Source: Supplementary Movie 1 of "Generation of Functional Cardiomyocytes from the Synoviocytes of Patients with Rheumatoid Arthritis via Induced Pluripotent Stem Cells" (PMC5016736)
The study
The authors reprogram joint-lining cells (fibroblast-like synoviocytes) from patients with rheumatoid arthritis or osteoarthritis, and skin fibroblasts from healthy people, into induced pluripotent stem cells (iPSCs). They put these through a cardiomyocyte differentiation protocol and compare the resulting cells between groups.

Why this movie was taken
It is part of the basic description of the differentiation cultures. Human iPSCs were grown as a monolayer and treated with the GSK3β inhibitor CHIR99021, then the Wnt antagonist IWR-1 from day 3, then medium with insulin from day 7. The movie probably shows a culture at about day 12; the exact day and the donor group are not stated. It is a single grey transmitted-light view, with no fluorescent marker, and no labels, clock or scale bar. The frame interval and scale are not given. The file has 495 frames but only about 97 distinct ones, so many are repeats.

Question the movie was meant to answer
What do the cells look like at this stage of differentiation, and is there any movement in the culture; if so, where and with what pattern over time?

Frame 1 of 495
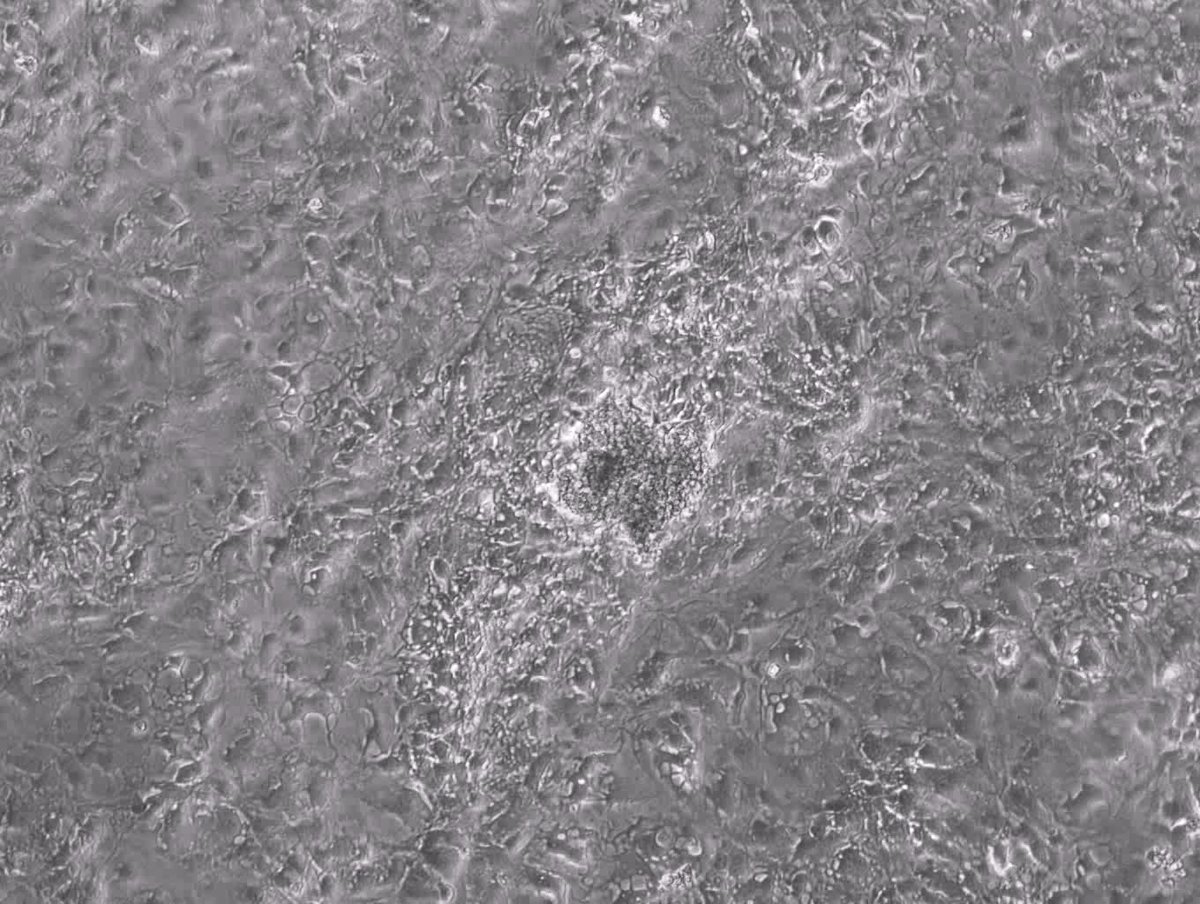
By this stage the iPSCs should have left pluripotency and become a mixed mesoderm-derived sheet. In this type of protocol, CHIR99021 blocks GSK3β, stabilising β-catenin and pushing the cells toward mesoderm. IWR-1 then stabilises Axin and shuts Wnt signalling down, which favours cardiac progenitors, and insulin later supports the survival and growth of the young cardiomyocytes. Such cells build sarcomeres and couple through gap junctions. Spontaneous depolarisation lets calcium in and triggers further release from the sarcoplasmic reticulum, so a coupled patch shortens together and drags its neighbours. The movie tests whether any part of this culture does that, and how regularly.

Here the cells form a confluent, uneven layer. Broad, flat, thinly spread cells lie to either side of a thicker, crowded band that crosses the sheet obliquely. Within the band, cells have piled into a compact, granular mound, dark because its depth scatters the transmitted light. The band is a plausible cardiomyocyte-rich zone and the flatter cells may be stromal, but without a marker neither identity is established. The mound could equally be heaped-up or dying cells. A single frame cannot show contraction, so this serves as the reference shape, with its phase in any cycle unknown.

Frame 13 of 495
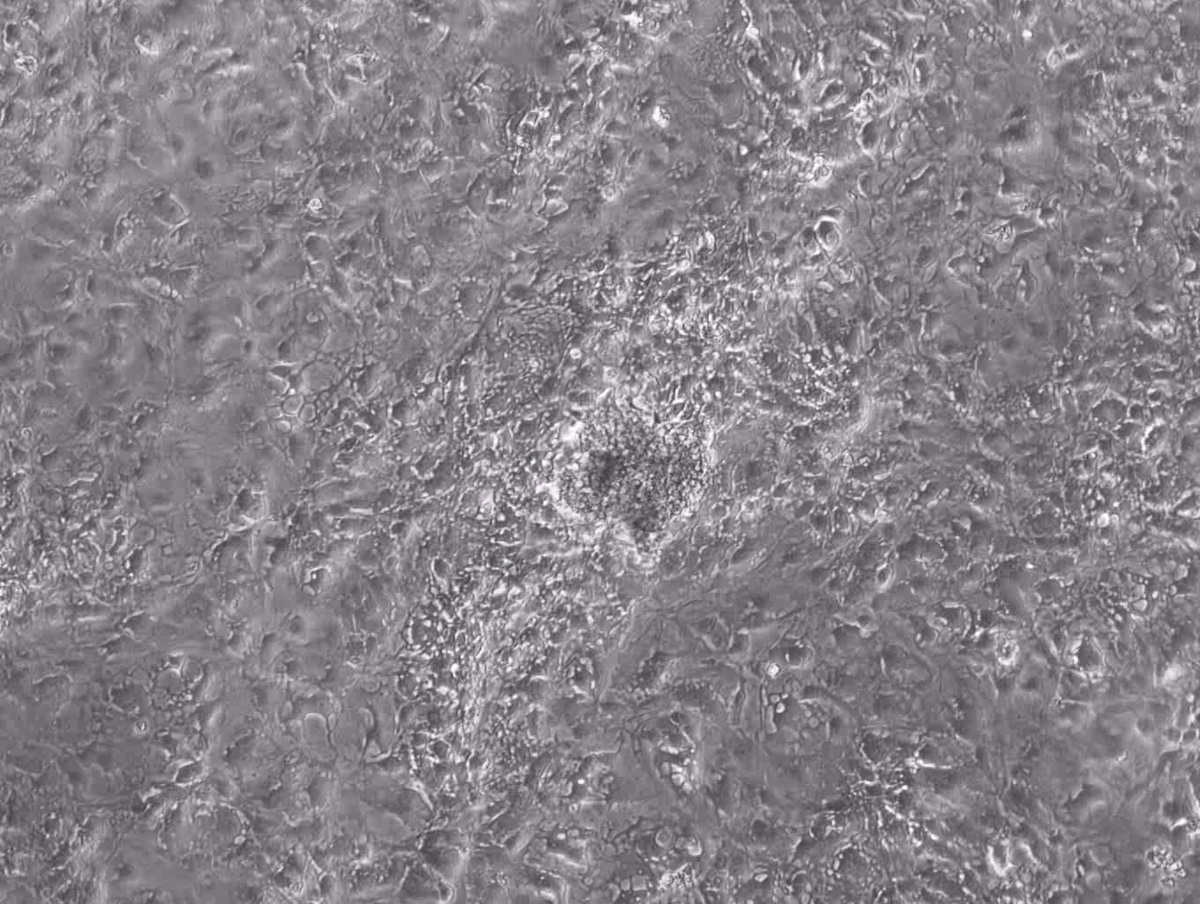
The mound makes its first visible contraction. It rests through frame 9, then at frame 10 its cells draw together and stay drawn in to frame 13. Its projected area falls by about 1.2%, and cells inside it move by up to nearly 1% of the mound's width. The movement is therefore too small to see at a glance. The crowded cells of the band shift with it, and a separate stellate patch, about three mound-widths away beyond the flat cells, also shortens. The flat cells just past the tapered tip stay still, as does most of the thin sheet.

A sudden, local inward movement suits cardiomyocyte twitching better than migration, which would not draw one patch together so abruptly while nearby flat cells stay put. Probably a calcium rise has engaged the sarcomeres of coupled cells, although neither calcium nor sarcomeres are seen. The image is held between source updates, so the length of the hold does not give the duration of the twitch. Relaxation has not yet been shown.

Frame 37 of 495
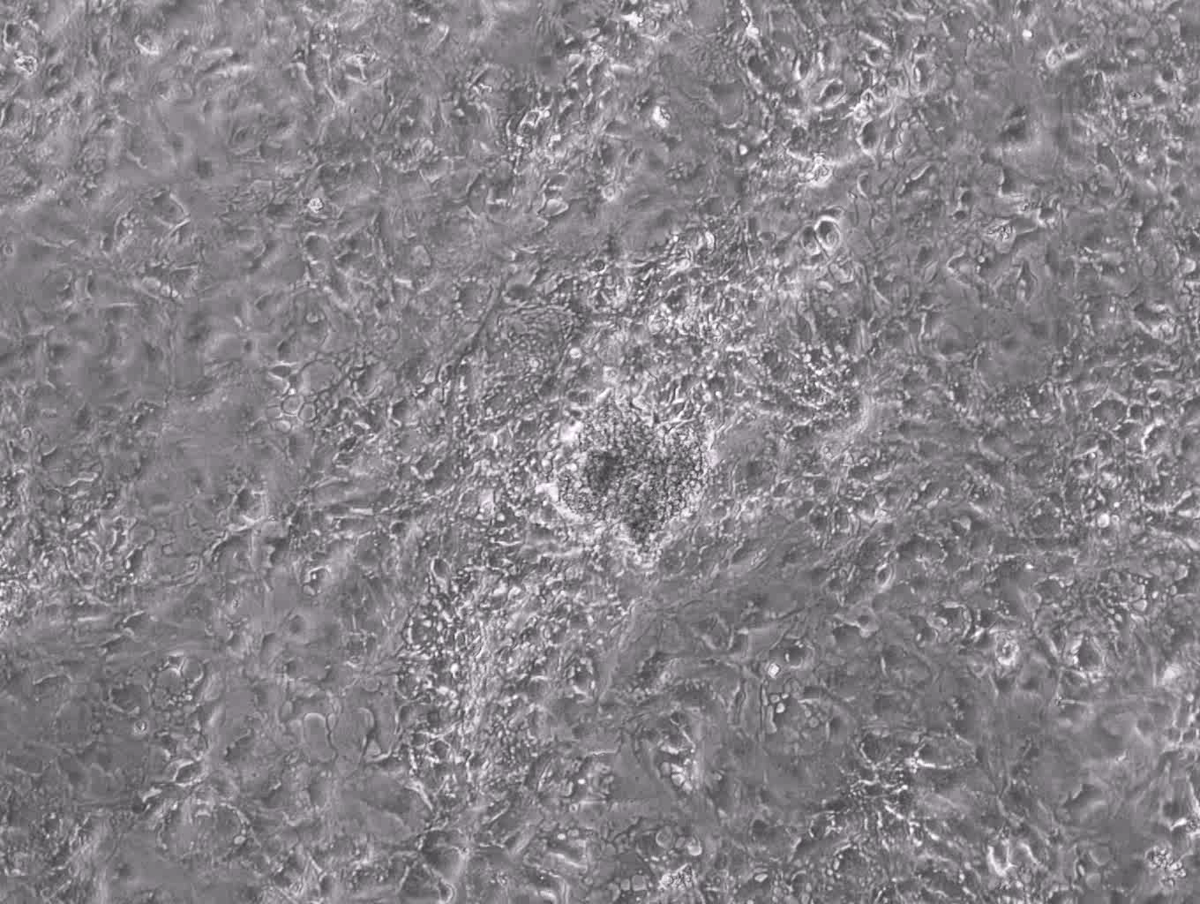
The mound relaxes and contracts again, so this is beating rather than a one-way shift. It returns to its resting arrangement at frame 21, shortens again at frame 23, changes to a different shortened shape at frame 31, and is back at rest from frame 33 to 37. Each time the projected area falls by roughly 1% and recovers. The band cells follow, while the flat cells past the tip stay still.

The two shortened shapes differ in which cells are active. At frame 23 the body of the mound shortens together with the distant stellate patch. At frame 31 the zone just above the tapered tip shortens too, while the stellate patch is at rest. The most likely reading is that several cardiomyocyte groups contract at slightly different moments, as expected where electrical coupling is patchy. In other human iPSC cardiomyocyte sheets, spontaneous contraction also started from multiple sites [PMC7511828]. Because images are held and skipped, the order of these shapes within one beat is not reliable.

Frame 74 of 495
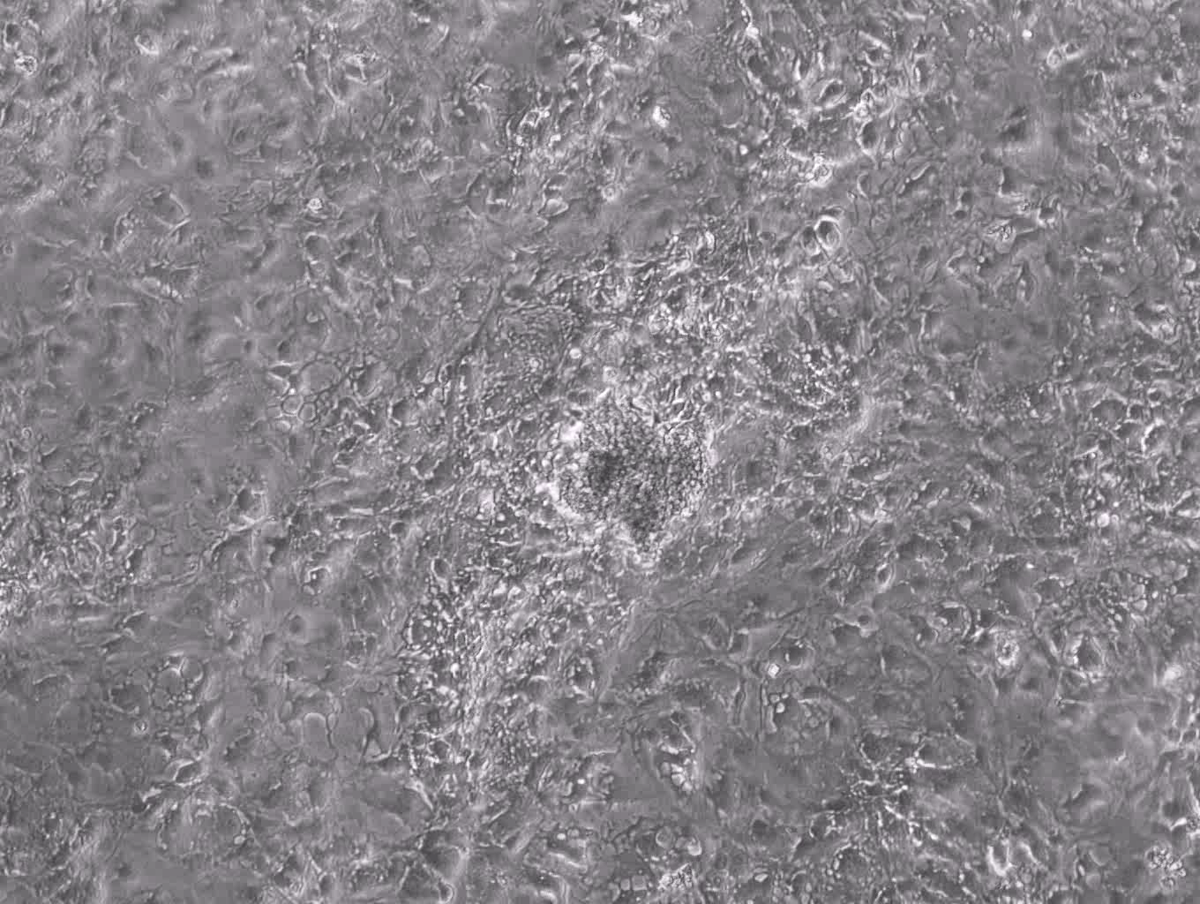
The mound keeps beating. It is shortened from frame 43 to 53 together with the distant stellate patch, rests from 54, shortens briefly at 63–64 with its tip zone included and the stellate patch at rest, rests again, and is shortening once more at frame 74. Each shortening takes about 0.9% off its projected area and is fully reversed, so the cells are cycling between tension and rest without creeping inward.

The band cells attached to the mound are tugged each time, which fits force passing through cell–cell junctions or matrix. The flat cells past the tip and the whorled patch hardly move, so either little force reaches them or they are firmly anchored. The same two shapes recur: mound with the stellate patch, and mound without it. This supports separate cell groups with different timing. The uneven spacing of the shortenings may come from irregularly captured images, so it is not evidence of arrhythmia.

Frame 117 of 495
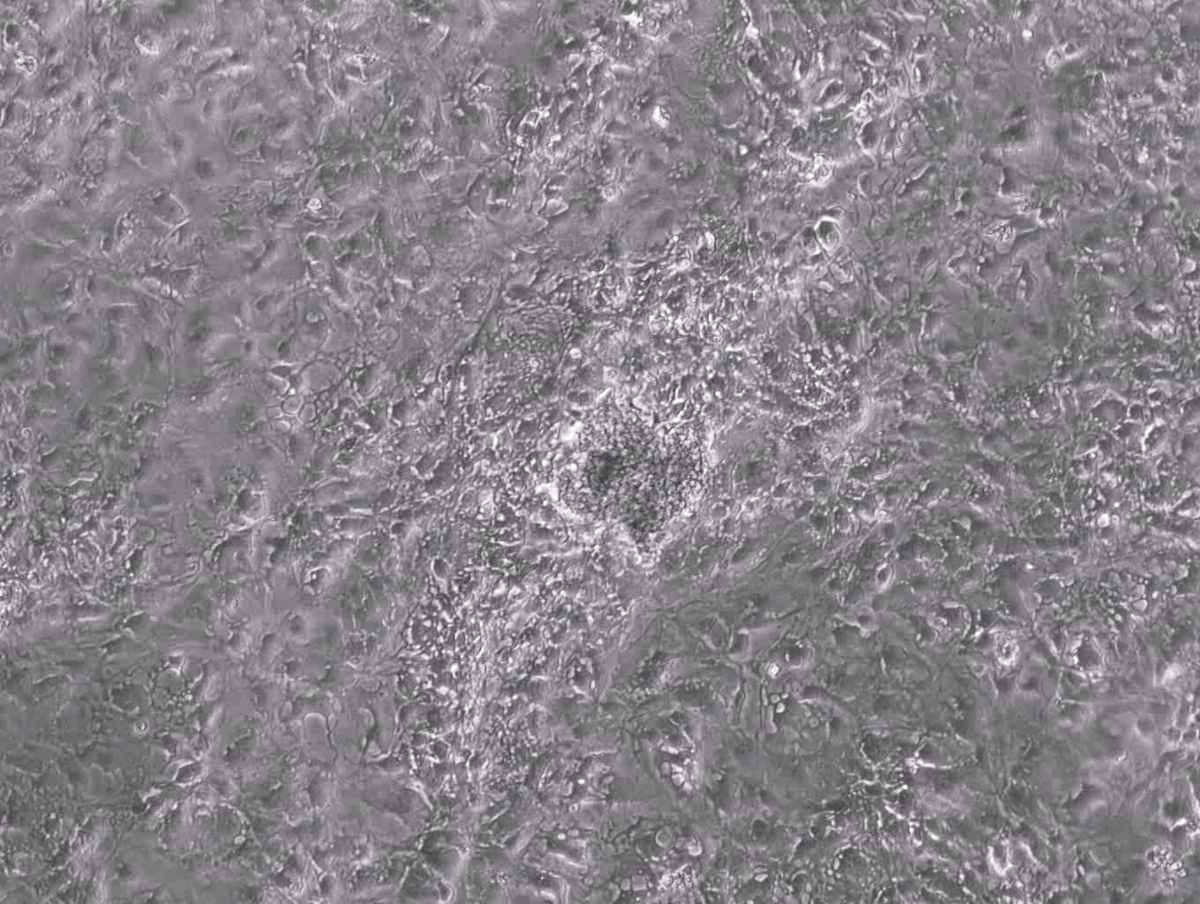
The mound continues its contraction cycle. It stays shortened to frame 84, relaxes at 85, is strongly drawn in at 96 with its tip zone included, eases to a partly shortened shape at 107, and is at rest again by frame 117. The projected area falls by about 1.1% at frame 96 and by 0.7% at 107, then recovers.

The two patches again differ in timing. At frame 96 the mound is contracted while the distant stellate patch is at rest. At 107 that patch has shortened while the mound's tip zone has already let go. Two cardiomyocyte groups sharing one pacemaker with a conduction delay could do this, as could two groups pacing independently; the movie does not separate them. The crowded band follows the mound, and the flat cells past the tip stay in place.

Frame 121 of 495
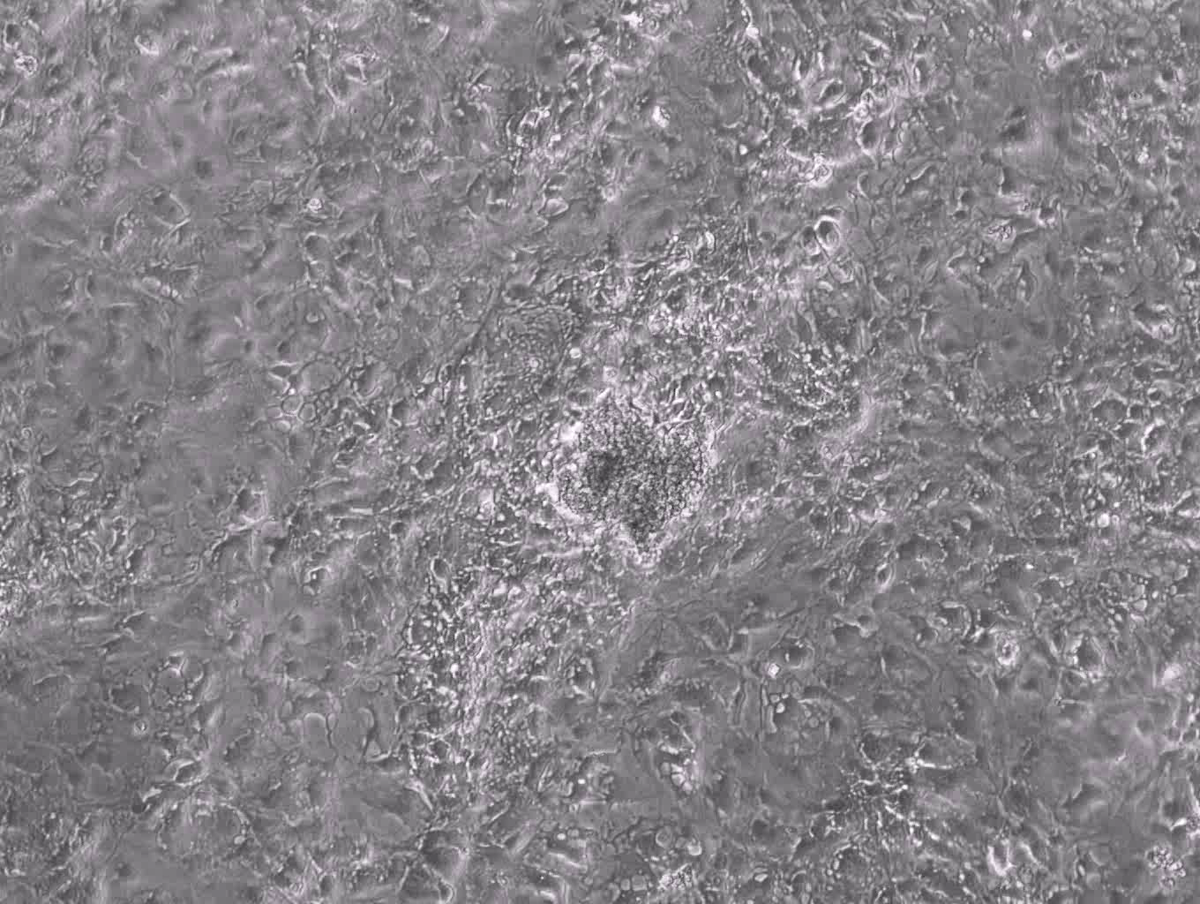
The mound is at rest throughout this short interval, as it has been since it relaxed at frame 117. Its grain looks different at frame 121, but the texture of the whole sheet changes with it and no cells are displaced, so this is an image refresh and not a twitch. The stellate patch beyond the flat cells is also at rest.

This is the relaxed phase between beats. By analogy with other cardiomyocytes, cytosolic calcium is probably low and most cross-bridges detached while the pacemaking cells drift toward threshold. The resting shape matches that of earlier rest phases, so the aggregate recovers its length after each contraction and is not slowly compacting.

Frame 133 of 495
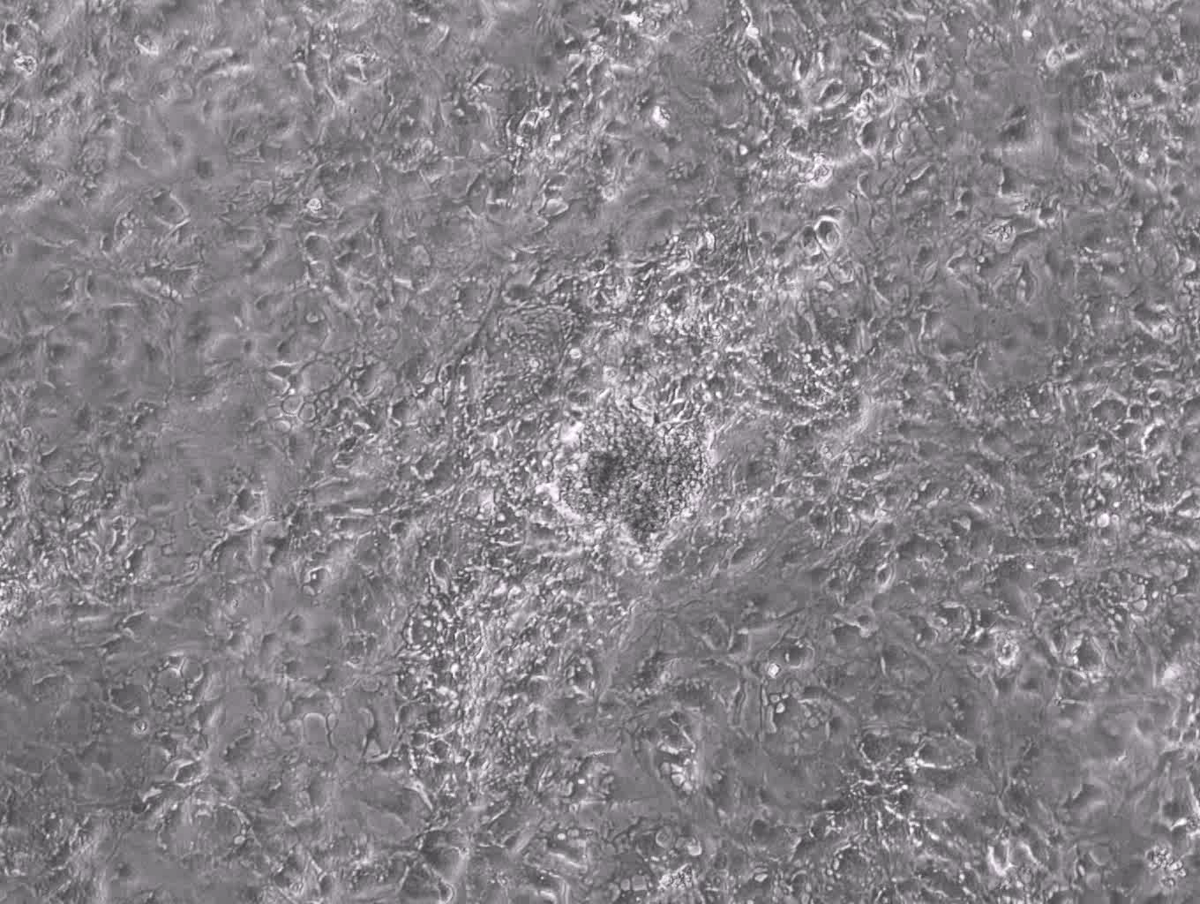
The mound contracts again. It rests until frame 127, then its cells draw together at frame 128 and remain drawn in at 133. Its projected area falls by about 1.1%, with the zone above the tapered tip shortening by nearly as much. The upper band is pulled along, while the whorled patch scarcely moves.

The distant stellate patch stays at rest, so this image catches the mound contracting alone. The tip cells seem to contract actively, since their own zone becomes smaller; a zone merely dragged by the body of the mound would shift or stretch. The flat cells immediately beyond the tip stay put, so the pull fades within a short distance there. The texture change at frame 133 covers the whole sheet and adds no movement.

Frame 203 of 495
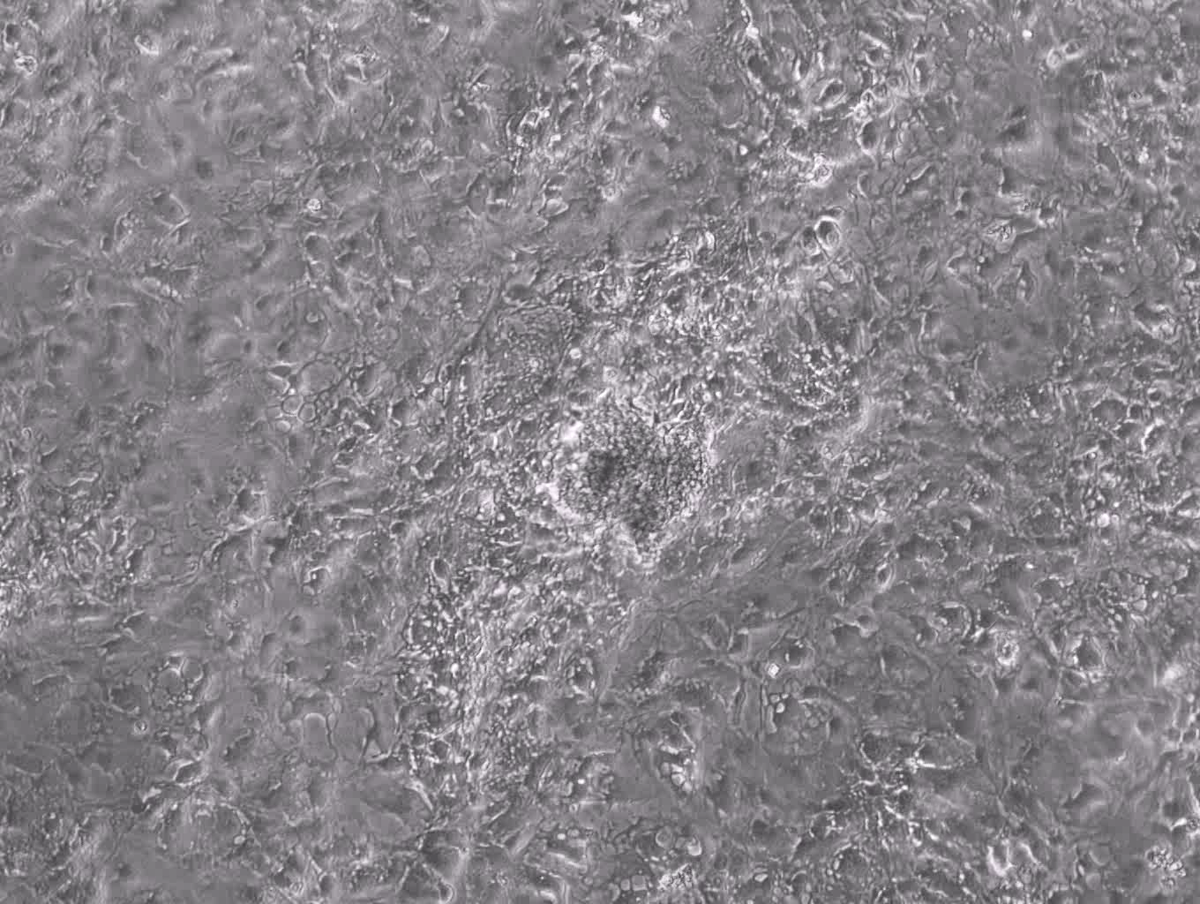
The mound beats repeatedly through this stretch. It is strongly contracted from about frame 161, again from 173 and again from 192, with complete rest at 149–150 and 181–182. Between the strong contractions it passes through partly shortened shapes at 139, 151, 171, 183 and 203. Its projected area drops by 1.1–1.4% at the strong contractions and by about 0.4–0.7% in the partial ones.

The distant stellate patch shortens in the partial images and is at or near rest in the strong ones, so the two cardiomyocyte groups are out of step. In the partial images the mound's body is shortened while its tip zone is near its resting size or slightly stretched, which suggests uneven activation within the mound as well. Brief extra images appear among the long holds, so the image spacing is uneven and no beat rate can be read here. The flat cells past the tip stay still.

